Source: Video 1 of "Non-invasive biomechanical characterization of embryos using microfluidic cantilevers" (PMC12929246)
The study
The authors use a hollow, microchanneled atomic force microscopy cantilever (FluidFM) to pick up single thawed mouse embryos (wild-type C57BL/6, late preimplantation stage) by suction, about -100 mbar, through an 8 µm aperture near its end. They press each embryo against the dish to estimate the stiffness of the zona pellucida, the glycoprotein coat around the embryo, then switch to positive pressure.

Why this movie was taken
It documents the positive-pressure step that follows a measurement. Single panel, seen on an inverted optical microscope, embryo in M2 medium at 37 °C in a Petri dish. The dark vertical bar is the cantilever; the round object at its end is the embryo. No fluorescent marker is described, so the green is probably only the colour of the illumination or display. No clock or scale bar is printed and the frame interval is not stated; embryo radius is given as about 50-60 µm. Many frames are duplicates (about 68 distinct of 395).

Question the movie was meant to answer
How do the embryo's position, shape and contact with the cantilever behave when positive pressure is applied?

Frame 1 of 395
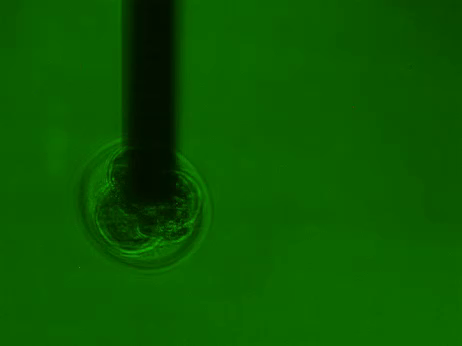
A mouse preimplantation embryo sits beneath the end of the hollow cantilever as a cluster of blastomeres inside its zona pellucida. This coat is a crosslinked mesh of secreted ZP glycoproteins that keeps the cells together and protects them until hatching. Being elastic and permeable to water and small solutes, it can bear a load while the cells inside remain separated from it by the fluid-filled perivitelline space.

Here the zona forms a smooth, nearly circular rim with no visible breach, and a clear gap separates it from the cells along much of its edge. Several bulging, granular cell outlines meet at clefts, and no blastocoel can be made out. The embryo therefore looks more like a cleavage-stage embryo or loosely compacted morula than an expanded blastocyst, although the cantilever hides part of it and the thaw may have loosened or shrunk the cells.

Suction through the 8 µm aperture probably pulled a small patch of zona against the opening, but that contact is hidden, and overlap alone does not prove attachment. Positive pressure should reverse the pull and push fluid against the coat. The test is whether the embryo detaches and drifts away, stays stuck by adhesion, or deforms. At this point it appears round and intact under the tip.

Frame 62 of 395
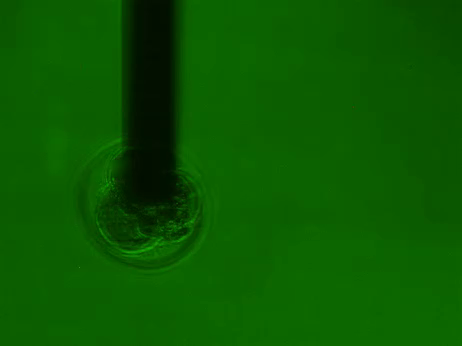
The embryo stays at the cantilever tip, with no sign yet of release. The zona is still round and unbroken, and the lower blastomeres keep the same bulges and clefts, so neither coat nor cells show clear deformation. The fluid-filled perivitelline gap also persists.

The only difference is along the flanks, where the zona and the blastomere edges beside the cantilever look softer without any measurable displacement. That could be the first trace of movement blended into this frame by video compression, so I would not read it as the zona yielding.

Since the moment of pressure reversal is not marked, this stillness could mean that outflow has not started, or that adhesion between the zona glycoproteins and the cantilever, or contact with the dish, is holding the embryo against it. These frames cannot separate the two.

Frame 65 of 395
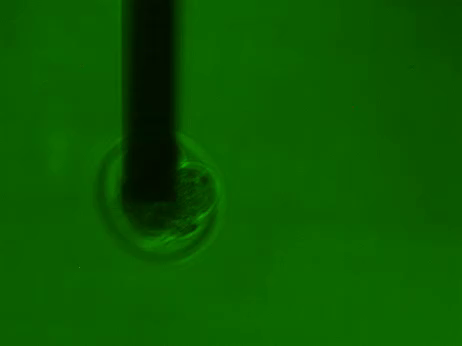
The embryo has begun to move relative to the cantilever: the exposed zona and the lower rim have shifted together by roughly 12 µm sideways and 6 µm toward the cantilever's base, judged against the embryo's stated size, while the tip stayed put. Such a step exceeds the 8 µm aperture, so the zona patch once facing the opening has probably slipped or rolled off it, as expected if outflow has replaced suction. The earlier softness along the flanks may have been the start of this motion.

The zona remains round, with no breach and only a few per cent less apparent width, so the push is moving the whole embryo rather than measurably denting its coat. A rounded blastomere is now exposed beside the cantilever, while the large cell that bulged on the opposite flank no longer shows there. The slide alone would have left its edge in view, so the cell cluster has probably also turned. Softer cell detail suggests a change in height or tilt.

The embryo still overlaps the tip, so lingering adhesion remains possible. Dish or stage movement dragging it could also contribute.

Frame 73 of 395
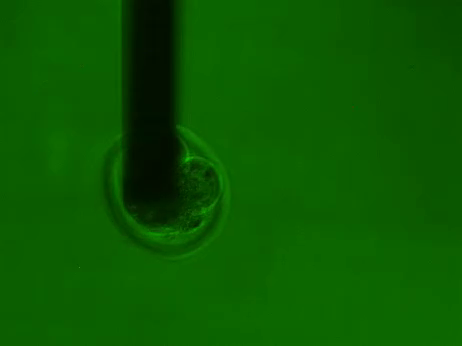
The embryo is still sliding or rolling under the cantilever, but it has not come free. Zona and cells moved together by about 4 µm sideways and 5-6 µm toward the cantilever's base, obliquely throughout and in smaller steps than before. Because this takes it no farther past the tip, the motion doesn't look like a jet blowing it clear. Outflow that pushes mainly toward the dish, leaving the embryo to roll between dish and cantilever, would fit better, though stage drift or residual adhesion remains possible.

The zona keeps its rounded outline and about the same width, and the perivitelline space is still open around the lower cells, so the coat carries the blastomeres along without visible collapse. The exposed blastomere, close to the zona, now shows a sharper membrane and granular cytoplasm. That probably reflects a change in the embryo's height or tilt rather than in the cell. Its intact outline gives no sign of lysis.

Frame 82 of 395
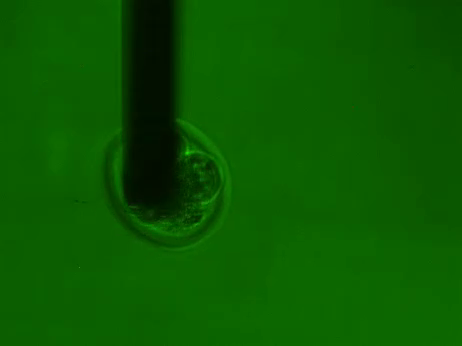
The embryo creeps farther under the cantilever toward its base and is still not released. Its exposed zona flank, the rounded blastomere and the lower rim all move together by about 6 µm, with almost no sideways motion, so coat and cells travel as one body. Rolling or sliding explains this better than compression, although the far side of the zona is hidden.

A small dark particle has appeared in the medium beside the far flank of the embryo and moves a few micrometres away from it. It drifts sideways while the embryo goes toward the cantilever's base, so it is not simply sharing the embryo's motion. It may be carried by fluid escaping around the tip, though one particle cannot establish outflow or rule out stage drift.

Internal granules and vesicle-like detail have sharpened in the exposed blastomere, and cell texture now shows just beyond the tip, consistent with a changed height or tilt. The membrane outline and zona remain unbroken. If outflow is acting, it is displacing the embryo without clearing it from the tip. Residual zona adhesion remains possible.

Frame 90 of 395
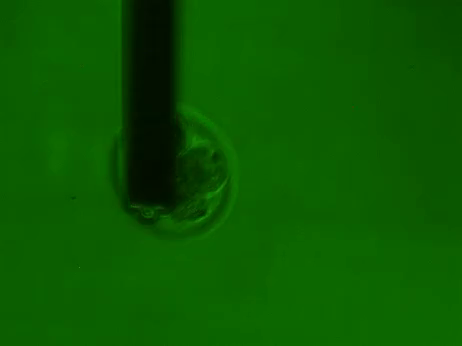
The embryo makes another quick slide beneath the cantilever, mostly in the later part of this interval. Zona and blastomeres travel together by about 10 µm toward the cantilever's base and 5–7 µm sideways, while the tip stays put. The zona remains nearly circular, unbroken and about as wide as before, so the force is still moving the embryo rather than visibly crushing its coat. Outflow acting off-centre could roll or push it this way, although lingering adhesion or contact with the dish may be guiding the path.

The zona rim and the exposed blastomere's granules have blurred, which fits a height change or tilt. A cleft between this blastomere and its lower neighbour remains distinct, with no sign of lysis.

As the cells retreat, they uncover a ring roughly 10 µm wide at the tip. Fainter traces were there before, so it is probably part of the cantilever or something stuck to it; an expelled bubble or vesicle remains possible. The embryo still overlaps the tip, so release is not shown.

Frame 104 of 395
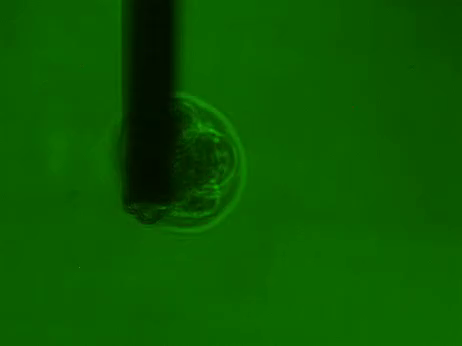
The embryo keeps sliding out from beneath the cantilever's side, in the same direction as before, but is still not released. Its zona and the exposed blastomere move together by about 6 µm sideways and 8-9 µm toward the cantilever's base, in similar steps through the interval. This steady drift fits a weak, off-centre push, probably outflow with rolling, more than sudden ejection.

The zona now shows a crisp, continuous, nearly circular rim along its exposed side, strengthening the case that the coat is intact and not lastingly dented there. The lower cells sit close to the rim, narrowing the perivitelline gap beneath them. The large blastomere shows a thin, smooth outer contour around granular cytoplasm, with no sign of lysis; its altered clefts probably reflect a new optical section or rotation.

The cantilever tip stays about equally sharp while zona and cells sharpen, so the embryo has probably changed height rather than the whole view being refocused. The drifting particle beside the embryo moves a few micrometres toward the cantilever's base and then blurs, perhaps because it leaves the focal plane. Zona adhesion to the cantilever remains possible.

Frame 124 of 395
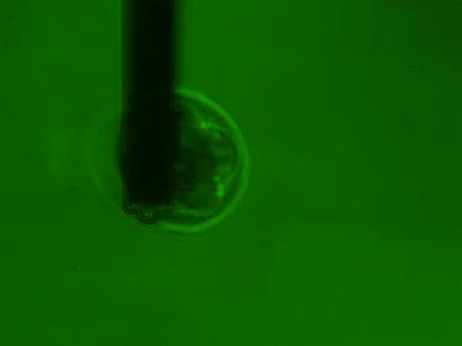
The embryo's slide is slowing to a stall, still without release. The exposed zona and the blastomere behind it move together by only 2-3 µm sideways and 2-3 µm toward the cantilever's base, nearly all of it early in the interval, so whatever pushed the embryo is now weak or balanced by contact with the dish or adhesion to the cantilever.

On the opposite flank a faint zona-like arc and dark cell margin emerge beyond the cantilever, and the arc moves outward by about 4 µm while the exposed side is still edging the other way. Pure sliding would move both sides the same way, and rolling alone cannot widen a sphere. The outline may therefore be enlarging: the coat could be flattening under load from the cantilever, or bulging as fluid enters it. The arc is diffuse, however, so neither its identity nor its exact position is secure.

The blastomere granules blur while the tip stays about as sharp, so the embryo is probably changing height. The visible zona remains continuous, and the perivitelline gap and blastomere contour persist, with no sign of rupture or lysis.

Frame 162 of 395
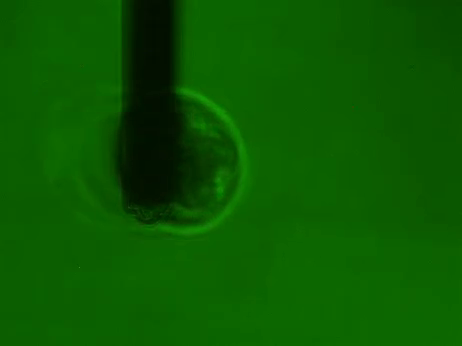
The embryo's outline is becoming lopsided, bulging on the flank opposite the exposed blastomere, still without release. The far zona-like arc travels outward by roughly 17 µm and gains extra fringes, while the exposed rim and the cells behind it ease back by only about 1 µm and the lower rim moves about 1 µm away from the cantilever's base. One half of the outline therefore moves while the other almost stands still.

The embryo also leaves the focal plane: the blastomere contour and clefts fade while the tip stays nearly as sharp. Defocus can thicken the arc and multiply its fringes, but would not readily carry one side of a sphere this far while the other keeps a firm rim. A real change of shape is therefore likelier than before, perhaps fluid swelling the perivitelline space on that side or the coat spreading under load. A blurred particle in the medium beyond this flank also drifts outward, by about 12 µm, as fluid displaced in that direction would carry it.

If the arc is not zona but some other boundary beside the embryo, the coat need not have swollen. The visible zona remains continuous and the perivitelline gap persists, with no sign of cell escape or collapse.

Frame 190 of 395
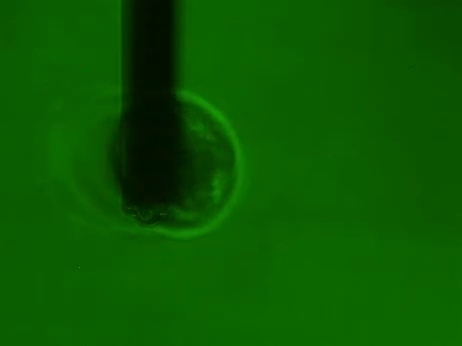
The embryo is now creeping back beneath the cantilever, still not released. Its exposed zona rim and the bright cell texture inside retreat together by about 3 µm toward the tip's shaft and slip roughly 2 µm away from the cantilever's base. The dark cell margin on the opposite flank moves outward by about 3-4 µm, so the cell mass travels as one body, as in slow rolling or sliding. A weakening push, or recoil of a zona patch still stuck to the cantilever, could cause the reversal.

The faint far arc moves farther, by about 5-8 µm, so the outline is still widening on that side, though more slowly than before. Because the cell margin follows only part of that distance, the gap between cells and arc grows, as expected if the coat is swelling or spreading around cells that keep their size.

The arc becomes more continuous and meets the lower rim at a shallow inward kink just beyond the tip. The cantilever may be denting or tilting the coat there, but two overlapping defocused contours would look similar. The visible zona stays unbroken, the perivitelline gap persists and no cells have escaped, although blurred clefts limit any judgement of individual blastomeres.

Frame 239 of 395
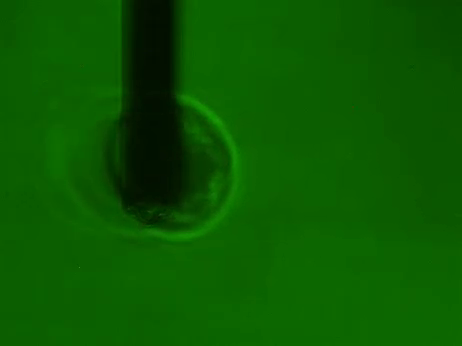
The embryo continues its slow slide or roll back beneath the cantilever, in the same direction as before, and remains unreleased. Its exposed zona flank and the granular cell texture retreat together by about 3 µm, while the upper and lower rims slip roughly 2-3 µm away from the cantilever's base. On the opposite flank the dark cell margin emerges by about 4-5 µm and becomes clearer, and the faint far arc moves outward by a similar 3-4 µm. Coat, cells and arc now move largely as one body, so the widening of the outline has stopped or nearly so.

The creep is also slower than before. Relaxing zona adhesion, or a weak outflow rolling the embryo against the dish, could produce such a decline; a sudden jet would not. In compressed pig oocytes, too, the zona's glycoproteins relax slowly after a rapid fluid outflow (PMC7979617), though nothing here shows that this is happening.

The shallow kink beyond the tip shifts with the zona rather than staying fixed to the cantilever, which weakens the idea of a dent pressed in by the tip. The ring there breaks into irregular streaks, perhaps because it is viewed through the moving embryo. The visible zona stays continuous and the perivitelline gap persists, with no escaped cells, though individual membranes cannot be judged.

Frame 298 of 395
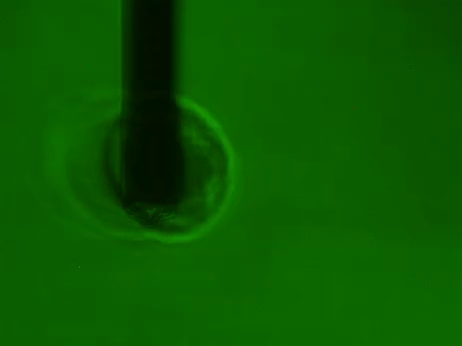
The embryo keeps creeping back beneath the cantilever, and nothing suggests release. Its exposed zona flank retreats by about 2-3 µm and the cell texture inside by about 2 µm, the lower rim slips about 2 µm farther from the cantilever's base, and the dark cell margin on the opposite flank edges outward by 1-2 µm. These small steps, spread over the interval, show coat and cells still moving largely together, as expected if the embryo rolls slowly under weak outflow or while a stuck zona patch relaxes.

Just past the tip, an oblique dark cell edge becomes clearer, and the faint far arc joins the lower rim more continuously. The shallow kink persists, so overlapping defocused contours and a mild fold in the coat both remain possible. The exposed rim also looks slightly less evenly curved, but too little to call buckling. The visible zona is unbroken and the perivitelline gap remains, with no escaped cells, though individual blastomeres cannot be judged.

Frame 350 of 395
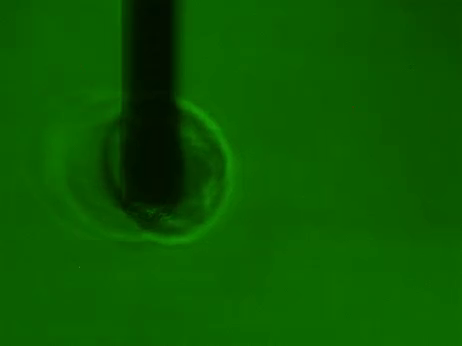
The embryo keeps creeping back beneath the cantilever, more slowly than before, and is still not released. Its exposed zona flank and the cell texture inside retreat by about 2 µm, and the upper and lower rims slip 1-2 µm farther from the cantilever's base. The dark cell margin on the opposite flank barely advances. Coat and cells therefore still travel largely as one body, rolling or sliding rather than being squeezed.

The creep has slowed progressively over the last three intervals, to about half its earlier speed if frame number tracks time, although duplicate frames make rates rough. A stuck zona patch recoiling as its tension runs down would slow like this, and so would a fading outflow or an embryo settling against the dish. The decline therefore cannot pick out one cause, but adhesion remains a good candidate for what keeps the embryo at the tip.

The shallow kink moves with the zona, again arguing against a dent fixed by the tip. The visible coat remains continuous with its perivitelline gap, and no cells have escaped.

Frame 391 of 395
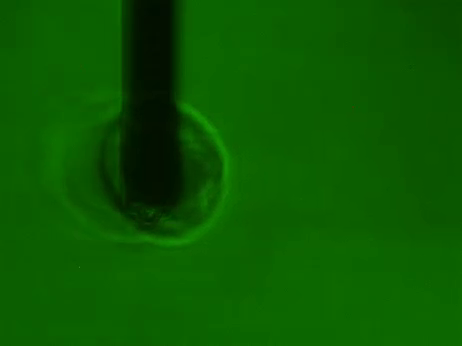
The embryo ends the movie much as it has been for some time: still under the cantilever tip, creeping back in the same direction and not released. Its exposed zona flank retreats by about 2-3 µm, the lower rim slips about 2 µm farther from the cantilever's base, and on the opposite flank the dark cell margin and faint far arc both move outward by about 2-3 µm. Because that arc keeps pace with coat and cells, it is probably zona, and the whole embryo is rolling or sliding with little further change in width.

After its gradual slowing, the creep picks up again to nearly twice the speed of the previous interval. Passive recoil of a stuck zona patch would not speed up on its own. Some renewed drive, such as a change in outflow, a small drift of cantilever or dish, or partial slip of an adhesion, therefore seems likelier, but nothing recorded here identifies it. Adhesion or dish contact probably resists release, though the contact is hidden.

The exposed rim looks slightly angular, perhaps from mild coat unevenness or a tilted view. The visible zona remains unbroken, with no cells escaping; this shows neither the embryo's viability nor damage beneath the tip.

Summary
The zona pellucida, an elastic glycoprotein coat, carries mechanical load while perivitelline fluid separates it from the blastomeres. Suction can hold a small zona patch against the cantilever aperture. Reversing the pressure should push fluid against that patch, with adhesion or dish contact resisting release. Yeasts held this way have been let go with a short positive pressure (PMC6057332).

The movie has no clock, so times are frame numbers. The embryo stayed still through frame 62, with a round coat and distinct blastomeres. By frame 65 it had slid abruptly, and through frame 104 it moved sideways and toward the cantilever's base. Motion nearly stalled by frame 124, with the exposed rim displaced about 30 µm sideways from its start. From about frame 107 to 190 a faint arc moved out on the opposite flank, by about 30 µm, while the exposed side moved only a few micrometres and cell detail blurred. From frames 162 to 391 the exposed rim crept back, recovering about half its displacement; after frame 190 coat, cells and arc moved largely together. The visible zona never broke, no cells escaped and the embryo never left the tip.

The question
The movie answers this partly. Position is clear: the embryo shifts rapidly (62–104), stalls (124), then slowly reverses (162–391), always overlapping the cantilever. Shape changes in two ways. The coat stays round but looks about 7% narrower by frame 73, perhaps from focus or from relief of an earlier load. Its outline then becomes about 25 µm wider on the far flank (113–190) and stays so, with a shallow kink beyond the tip. Swelling by fluid or spreading under load could explain this; defocus or tilt alone would not easily move one side only, but the arc's identity as zona is unproven. No rupture is visible. Contact is only inferred: the motion exceeds the aperture's width, so the original patch probably slipped, yet no release is seen. Adhesion could explain this, but overlap does not prove it, and the pressure onset is unmarked.

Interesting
First, the far arc ends roughly 30 µm or more from the dark cell margin (239, 391), much farther than the zona lies from the cells on the exposed side, while the cell mass stays about as wide as at the start. Fluid entering beneath the coat could open this gap; in biopsy work, medium injected through an opened zona enlarges the perivitelline space (PMC8967278). Spreading under the cantilever, or a boundary that is not zona, are alternatives. Confidence is moderate that the outline widens and low for the cause. Image z-stacks with fluorescent dextran in the cantilever fluid.

Second, the reverse creep slows about threefold from 162 to 350 and then nearly doubles in speed (350–391). Relaxation of a stuck zona patch or fading flow fits the slowing; the later rise needs some renewed drive. I am fairly sure of the creep, less of its rate because duplicate frames blur the timing, and unsure of its cause. Record timestamps, pressure and cantilever force, and compare antifouling-coated with uncoated cantilevers.

Third, a dark particle appears beside the embryo by frame 75 and drifts outward, first by about 9 µm up to 86 and again by about 12 µm from 124 to 162. It may trace displaced fluid, but it is a single particle, so confidence is low. Seed the medium with tracer beads and repeat with the pressure off.

